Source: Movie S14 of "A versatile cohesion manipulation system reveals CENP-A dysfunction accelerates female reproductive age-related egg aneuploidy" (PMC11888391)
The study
The authors work with eggs from knockin mice whose meiotic cohesin subunit REC8 is fused to FKBP12F36V-mClover3, so that the drug dTAG-13 can target it for degradation. They combine this with TRIM-Away, in which an injected antibody plus TRIM21 targets a chosen protein for degradation, and film the chromatids.

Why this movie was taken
It is one of four conditions (DMSO or dTAG-13, each with control IgG or CENP-A antibody). This metaphase II-arrested egg expresses TRIM21, was treated with DMSO (the solvent control for dTAG-13) and was injected with an antibody against CENP-A, a centromeric histone H3 variant. Grey shows chromatids labelled with H2B-mScarlet; there is a single panel and no other marker. Confocal stacks were taken every 6 min; the printed clock runs from 0 to 240 min, with 0 the start of imaging, not of treatment. Scale bar 10 µm.

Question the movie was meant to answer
How are the chromatids arranged over time in an egg where CENP-A is targeted but REC8 is not, and does the arrangement change?

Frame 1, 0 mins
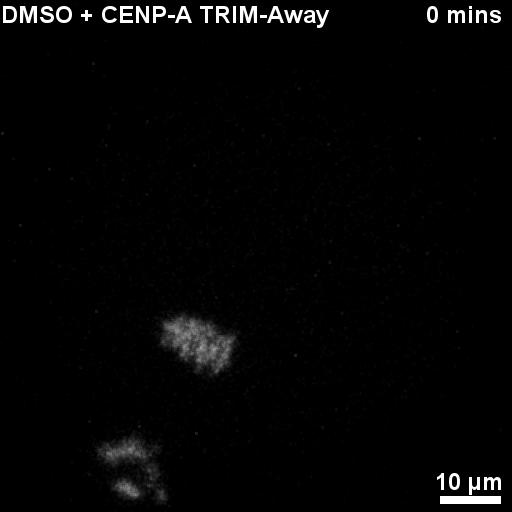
This mouse egg is held in metaphase II, where 20 chromosomes, each a pair of sister chromatids, normally sit at the equator of a spindle until fertilisation. From other work, REC8 cohesin near the centromeres, shielded from separase, keeps the sisters together, and CENP-A nucleosomes mark where kinetochores assemble. Microtubules pull sister kinetochores toward opposite poles, and cohesin resists, giving the tension that stabilises alignment. Here TRIM21 and the antibody should send CENP-A to the proteasome, while DMSO should leave REC8 in place. The test is whether targeting CENP-A alone disturbs the chromatids, either by weakening kinetochore attachment or by loosening sister pairing.

At the start of imaging, the egg still holds its chromosomes in one coherent group: H2B-mScarlet shows a compact band about 12 µm long and 7 µm thick, with short rod-like ridges across it that are probably individual chromosomes. No chromatids lie scattered in the nearby cytoplasm, so alignment looks intact, though the spindle and the extent of CENP-A loss are not visible. The separate, irregular DNA clumps about 20 µm away are probably the first polar body's discarded chromosomes, so they should not be read as chromatids escaping from the egg's plate.

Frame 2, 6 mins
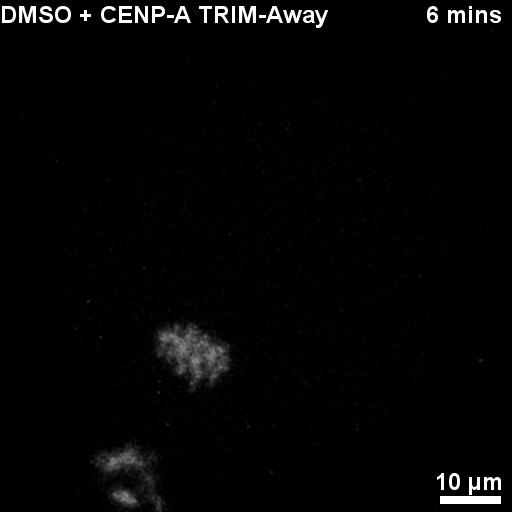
The egg keeps its chromosomes together as one metaphase plate over these 6 minutes, with no chromatid separating from the group. The plate moves about 2 µm, but the presumed polar body DNA moves almost the same distance in the same direction, so the whole egg has shifted or rolled slightly rather than the spindle carrying the chromosomes through the cytoplasm.

Within the plate, the ridges have rearranged a little, and one or two short projections stand out more clearly on the edge facing the polar body. These are probably chromosome arms, which are free to swing while the centromeres stay tethered to microtubules, or a slightly different view of the plate after the egg moved. Neither reading requires sister chromatids to have come apart. So far the arrangement fits sister pairing held by the intact REC8, but one interval is too short to show whether targeting CENP-A weakens attachment.

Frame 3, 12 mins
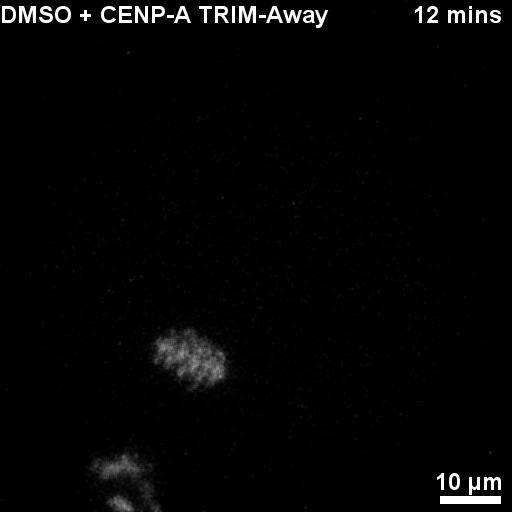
The egg still holds its chromosomes in a single metaphase plate, and the projections that stood out at 6 minutes did not grow into escaping chromatids. They are now shorter or fainter and the edge facing the polar body is more even, with only a dim tuft left there. This reversal supports the earlier reading of chromosome arms swinging, or turning in and out of view, while their centromeres stay tethered. Sister chromatids that had lost cohesion would more likely move away from the plate or spread along the spindle.

The plate keeps nearly the same length, width and tilt. It shifts by less than 1 µm, and the presumed polar body DNA shifts a similar amount the same way, so this is again mostly movement of the whole egg. Sister pairing and alignment therefore look stable so far, although H2B-mScarlet cannot show how much CENP-A remains or how strongly the kinetochores are pulled.

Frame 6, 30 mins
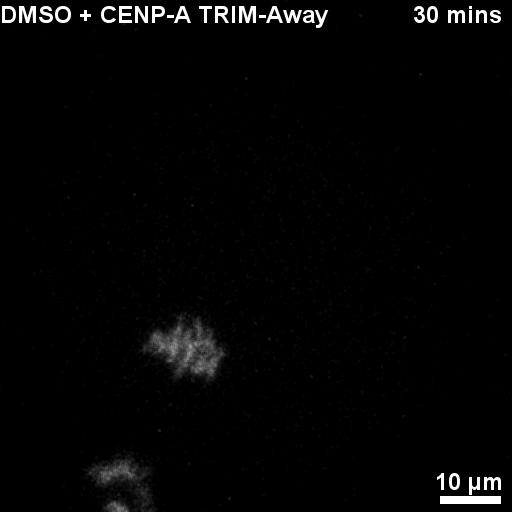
The egg still keeps its chromosomes in one group, but the metaphase plate is becoming less even. Over these 18 minutes one end of the plate narrows into a blunt protrusion, a change that builds from one time point to the next, while the rest of the plate thickens from about 8 to 9 µm. By 30 minutes, finger-like projections also stand out from the edge facing away from the polar body, and the ridges across the plate are more distinct. These ridges are probably chromosomes or their arms, lying roughly along the spindle axis.

The plate and the presumed polar body DNA have moved about 2 to 2.5 µm farther apart and the plate has turned by roughly 5–10°, so a simple shift of the whole egg no longer explains the motion. The spindle may be moving or turning, which could also expose the arms by changing the view. Alternatively, CENP-A loss may be weakening kinetochore attachment and letting some chromosomes slip out of register. No chromatid has broken away, so REC8 cohesion probably still holds sisters together, though individual pairs cannot be resolved.

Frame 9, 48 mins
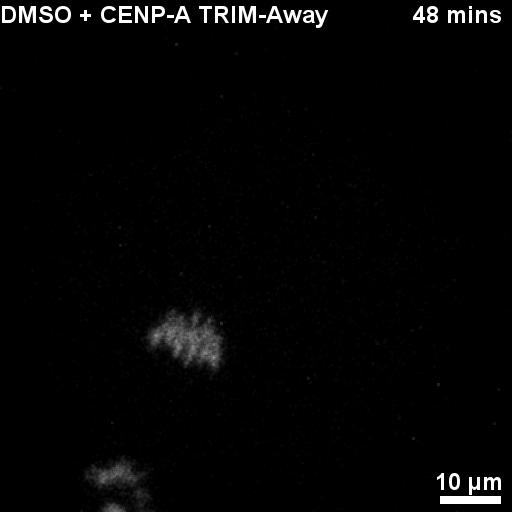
The egg keeps its chromosomes in one plate, although the unevenness seen at 30 minutes peaks before it eases. The protruding end is less distinct at 36 minutes, but at 42 it is a compact bright lobe on a bowed plate, and a small projection stands off the edge away from the polar body on a dim neck. At 48 minutes the projections there remain joined, and the end is a tapered tip bent slightly toward the polar body, in a plate still about 12 µm long. The piece does not go farther out, so chromosome jostling, a swinging arm or a turning plate fits better than chromosomes slipping steadily out of register.

Roughly parallel ridges cross the plate and end as short teeth on both edges, as expected if chromosome arms extend to either side of tethered centromeres. The plate also moves about 2 µm farther from the presumed polar body DNA, mostly in the last 6 minutes, without breaking up, so the spindle probably shifts or rotates with its chromosomes attached. Any CENP-A loss has not visibly undone alignment so far, perhaps because kinetochores already assembled still hold microtubules and REC8 still joins sisters.

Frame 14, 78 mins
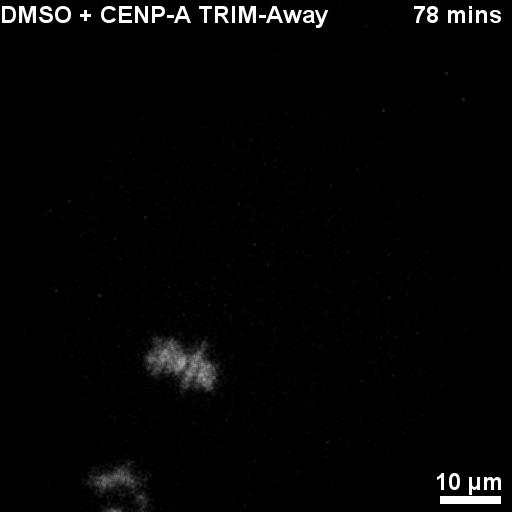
The egg still holds its chromosomes in one plate, but they have regrouped within it. The tapered end is drawn back into the band by about 60–66 minutes, when the plate is at its thinnest, near 7 µm, supporting chromosome jostling or plate turning over lasting misalignment. A waist then appears at 72 minutes and deepens by 78, leaving two connected, slightly offset clusters, with a thin projection, probably a chromosome arm, beside the notch.

The clusters sit side by side along the plate, which stays about 12 µm long, rather than moving apart along the presumed spindle axis. This does not look like sister separation or anaphase, so REC8 probably still pairs sisters. The waist could be a local gap between chromosomes, a bend, or a turned view; weakened kinetochore attachment remains possible.

The plate first drifts another 1–1.5 µm away from the nearly stationary polar body DNA until 60 minutes, then reverses and returns about 4.5 µm by 78, more than half of it in the last 6 minutes. The spindle probably shifts or rolls with its chromosomes attached.

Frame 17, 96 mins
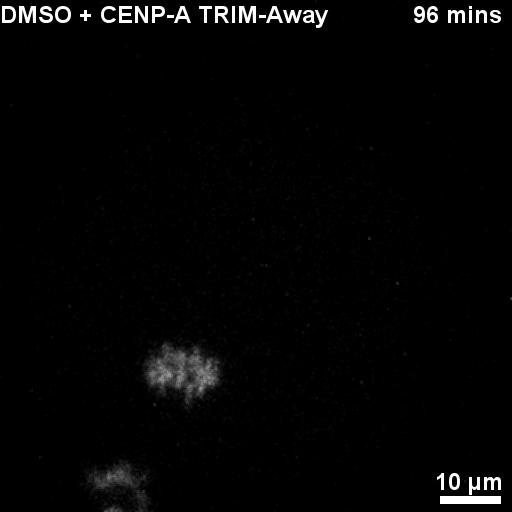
The egg draws its two chromosome clusters back into one metaphase plate, so the waist at 78 minutes was a temporary gap, bend or view rather than the start of the plate splitting. The notch is already filling by 84 minutes, and by 90 the band is continuous and turned roughly 20° from its earlier tilt, while the presumed polar body DNA barely moves. This turn supports the spindle rotating or rolling with its chromosomes attached.

Two finger-like projections stand out on the edge away from the polar body at 90 minutes. By 96 these are shorter, and another extends from the opposite edge, still joined to the plate, as expected of moving chromosome arms. The plate is still about 12 µm long but looks broader, with a small dim gap inside. It may be tipping toward a more face-on view, or chromosomes may be held slightly less tightly in register as CENP-A is targeted. No chromatid has detached, so REC8 probably still holds sisters together.

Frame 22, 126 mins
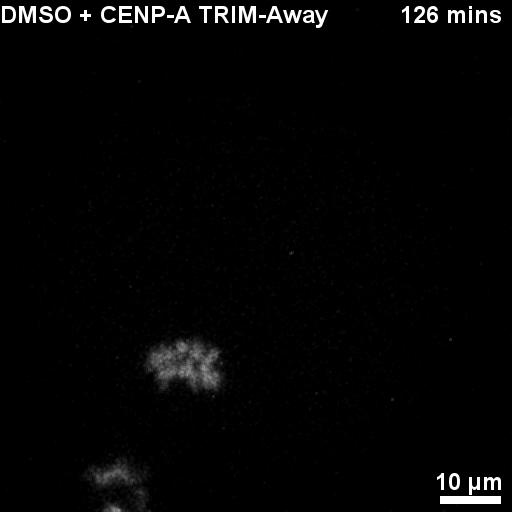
The egg still holds its chromosomes in one metaphase plate two hours into imaging, and they keep shifting against one another without separating. The dim gap at 96 minutes is replaced by 102 minutes with distinct, roughly parallel ridges across the plate, so it was not lasting loosening. A finger-like projection, probably a chromosome arm, stands out near one end of the edge away from the polar body at 114 minutes and is much less distinct by 120.

A notch then opens in the edge facing the polar body and remains at 126 minutes, about 3 µm wide and 2 µm deep, making the plate look arched. Chromosomes in the middle may sit slightly farther from that side, or the plate may be bending or turning. Weaker kinetochore attachment could contribute, but the plate stays about 12 µm long, changes tilt only modestly and drifts little. No chromatids detach, as expected if REC8 still pairs sisters.

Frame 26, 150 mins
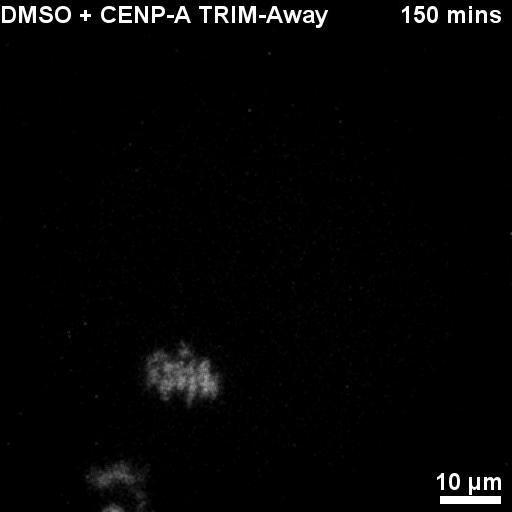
The egg still keeps its chromosomes in one metaphase plate, and the arch seen at 126 minutes proves temporary. By 132 minutes chromosome material begins to fill the notch facing the polar body, and the edge then becomes a row of short teeth, so chromosomes there were probably jostling or turning in view.

From 144 minutes, slender projections stand out from both edges near the middle, and by 150 each reaches about 2–3 µm beyond the plate. The one facing away from the polar body joins it through a dimmer neck. These could be arms of chromosomes still tethered at their centromeres, or chromosomes sitting slightly off the equator because CENP-A loss has weakened attachment. Neither has detached, and the plate stays about 12 µm long without splitting into two sets, consistent with REC8 still holding sisters together.

The plate also moves about 1.5 µm toward the nearly stationary polar body DNA, mostly between 138 and 144 minutes, probably as the spindle shifts with its chromosomes.

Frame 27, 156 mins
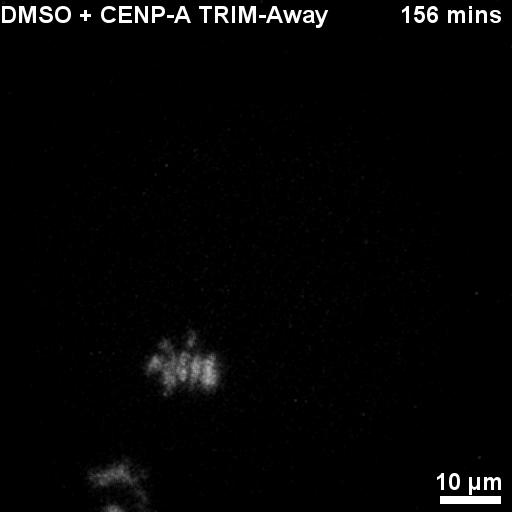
The egg's chromosomes are now less tightly packed and less evenly aligned than at 150 minutes, though most still share one metaphase plate. The band resolves into about four or five upright columns with dim gaps, probably chromosomes or small groups lying along the spindle axis. The columns span nearly the same 12 µm, so the plate may have loosened or turned to a clearer view.

On the edge away from the polar body, the necked projection is now a piece about 3 µm long, almost separated from the plate by a dim gap. A second, still joined projection appears nearer one end. Faint signal still bridges the gap, so the piece could be a chromosome slightly off the equator because its kinetochore attachment is weaker, or an arm whose neck is thin or out of focus; this view cannot choose between them. No clear partner stands opposite, so sister separation is not shown, and REC8 may still hold the pairs.

The projection facing the polar body near the middle has gone, and the plate moves about 1–1.5 µm away from the nearly stationary polar body DNA, probably with its spindle.

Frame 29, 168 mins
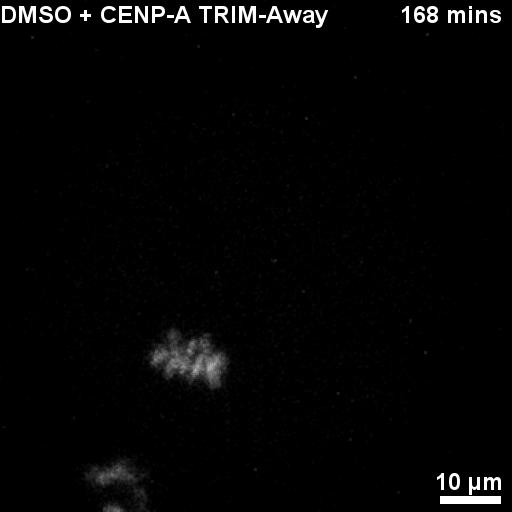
The egg draws the nearly separated piece back against its metaphase plate, so the loosening at 156 minutes has not progressed to chromosome loss. By 162 minutes that piece is a finger continuous with the band, though still with a dim neck, and by 168 its place is taken by short, rounded lobes on the edge away from the polar body. A swinging arm or a change of view fits this return, as does a chromosome briefly displaced and pulled back by microtubules still attached to it.

The upright columns slant by 162 minutes and then merge into a less ordered band, still about 12 µm long. The plate as a whole turns only about 5° and drifts about 1 µm, probably with its spindle, so much of the change comes from chromosomes or their arms moving within the plate, or from tipping that this view does not show. A projection near one end persists, and a blunt extension toward the polar body side appears at the other end; both remain joined. Some unevenness therefore remains, possibly from weakened attachment, but no separated sisters are visible, consistent with REC8 cohesion holding.

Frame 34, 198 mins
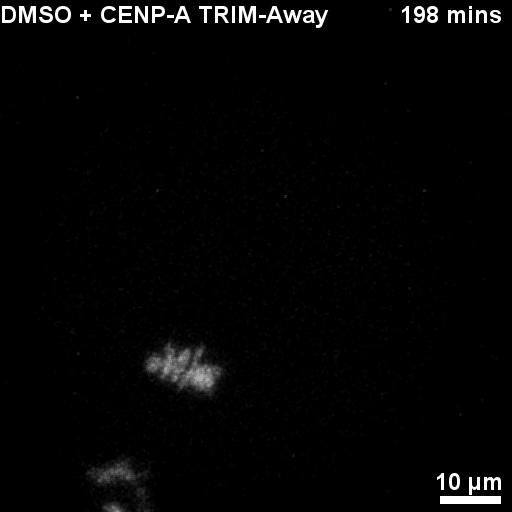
The egg keeps all its chromosomes in one metaphase plate past three hours, and the unevenness seen at 168 minutes does not build up. By 174 minutes the blunt extension toward the polar body side and the lobes on the opposite edge have been largely drawn in. The plate then tilts more steeply, most clearly at 180 minutes, and has partly turned back by 198, probably as the spindle rocks with its chromosomes attached.

A slender strand reaches toward the polar body side at 186 minutes and is gone by 192, too brief and too thin to suggest a lost chromosome; a swinging arm fits better. By 198 minutes slanted, roughly parallel ridges cross the plate, with finger-like tips on the edge away from the polar body and a denser cluster at one end, where chromosomes probably overlap. The plate is still about 12 µm long, with no separated sisters, so REC8 cohesion probably holds. Repeated recovery also suggests that kinetochores still grip microtubules, whatever CENP-A remains.

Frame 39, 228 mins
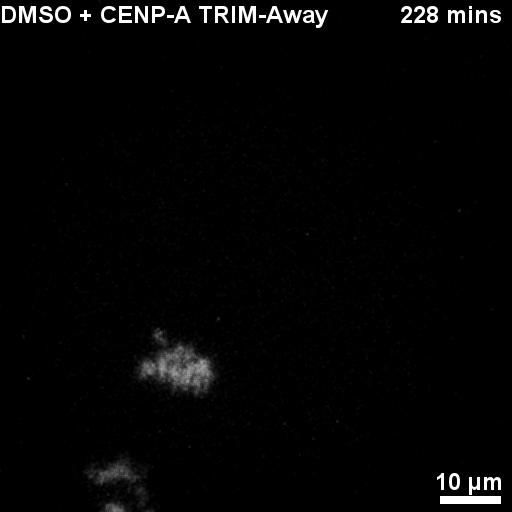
The egg keeps nearly all its chromosomes in one metaphase plate, but one small piece now almost stands clear of it on the edge away from the polar body. For most of this interval the plate is compact, its slanted ridges and finger-like tips blending into a more even band by 210 minutes. A small bump appears near one end at 222 minutes, and by 228 a piece about 2–3 µm long lies beyond the edge there, with only a dim link to the plate. The same end of the plate also narrows to a rounded lobe set off by a dim groove, so chromosomes at this end are packed more loosely than the rest.

The piece could be a chromosome slipping off the equator as CENP-A loss weakens its attachment, a single chromatid, or a chromosome arm with a thin or out-of-focus neck. The similar piece at 156 minutes rejoined the plate, so one time point cannot show lasting loss. No matching partner appears opposite, and the plate stays about 12 µm long without splitting into two sets, so REC8 probably still holds most sisters together. The polar body DNA hardly moves and the plate drifts only about 1 µm, so whole-egg movement does not explain the piece.

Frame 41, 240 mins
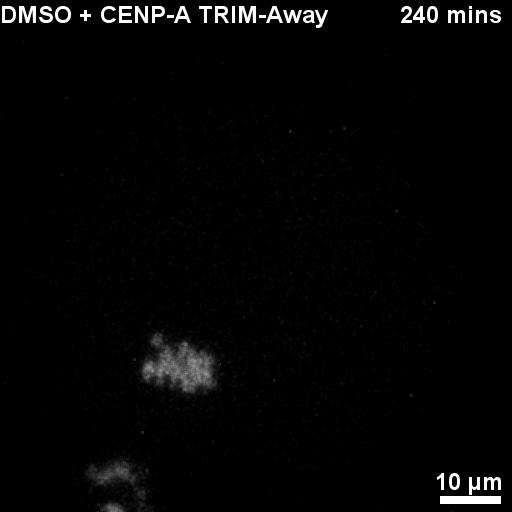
The egg ends four hours of imaging with its chromosomes still in one metaphase plate, and the small piece that nearly stood clear at 228 minutes has not escaped. By 234 minutes it is dimmer and lies nearer the plate, which turns about 10° over the same 6 minutes and then partly back. By 240 the piece is a rounded knob about 1 µm closer than before, joined to the plate by a short link. An arm with a thin neck, or a chromosome still held by microtubules, now fits better than a lost chromatid, though it has not fully rejoined.

The plate remains about 12 µm long, with the rounded lobe still at the same end, another finger-like tip near its middle and short teeth on the polar body side, probably chromosome arms. Over the whole movie, chromosomes jostled and the plate turned, but no sister sets separated or scattered. With REC8 not targeted, cohesion probably kept sisters paired, and existing kinetochores probably kept their grip. This jostling does not exceed that in the study's DMSO and control IgG egg, whose plate also loosens and briefly lets a piece stand clear. How much CENP-A was removed still needs measuring.

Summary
A metaphase II egg waits for fertilisation with its sister chromatids paired on the spindle. From other work, REC8 cohesin near the centromeres resists the pull of microtubules on kinetochores, which are built on CENP-A chromatin. Here CENP-A is targeted and REC8 is not. The egg kept its chromosomes in one plate about 12 µm long from 0 to 240 min, but the plate was not still. Its edges became uneven by 30–42 min, a waist formed at 72–78 min and closed by 90, and an arch at 126 min filled in from 132. Small pieces stood off the edge on dim necks at 42, 156 and 228 min; the first two stayed joined or rejoined, and the last was a linked knob at 240. The plate also turned and drifted relative to the presumed polar body DNA, probably with its spindle. Cohesion probably kept sisters together while chromosomes or their arms moved within the plate.

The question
With CENP-A targeted and REC8 left in place, the chromatids stay grouped in one metaphase plate for four hours. The outline changes repeatedly, but no two sister sets form and no chromatids scatter. The 0, 30, 126, 168 and 240 min frames show this; 42, 156 and 228 min come closest to a chromosome leaving, and the knob at 240 min is unresolved. The study's other eggs, one per condition, help judge this. The DMSO and IgG egg jostles at least as much: its plate loosens from about 6 to 9 µm thick, and a piece stands more than 1 µm clear at 228 min. The dTAG-13 and IgG egg lets pieces stand up to about 3 µm clear, for example at 78–90 min. With dTAG-13 and CENP-A antibody together, several pieces lie well off the plate, on both sides, from about 156 min. So this egg shows no visible disturbance beyond its control, and lasting scatter appears only where REC8 is targeted too. One egg per condition cannot prove the interaction, and CENP-A, REC8, kinetochores and spindle are not visible.

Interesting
First, small pieces leave the plate edge and return or draw closer (42–48, 156–162 and 228–240 min). They could be swinging arms, or chromosomes that microtubules pull back; eggs with partly depleted REC8 return about 62% of misaligned chromatids to the equator within 3 h (PMC9858517). Pieces also leave and return in the untargeted DMSO egg of the same study, so this need not reflect CENP-A loss. Labelling centromeres and microtubules, with faster imaging and counts across many eggs, would settle it.

Second, the plate drifts away from the presumed polar body DNA until 60 min and returns about 4.5 µm by 78, then turns by 90, while that DNA barely moves. The IgG egg's plate travels even farther, over 15 µm between 54 and 126 min, so this motion is not a sign of CENP-A targeting. Spindle movement is likely, perhaps driven by cortical actin, which is a guess. Imaging spindle and actin, then disrupting actin, would test it.

Third, alignment holds although CENP-A is targeted. In other work, CENP-A TRIM-Away begun in prophase oocytes cut CENP-A by 76–84%, left REC8 levels unchanged, and misaligned chromosomes in 85% of oocytes at metaphase I (PMC13679647). Kinetochores already attached at metaphase II may tolerate the loss better, REC8 may mask it, or removal here may be incomplete. I cannot choose between these. Measuring CENP-A, CENP-C, the distance between sister kinetochores and cold-stable microtubules in the same eggs would help.

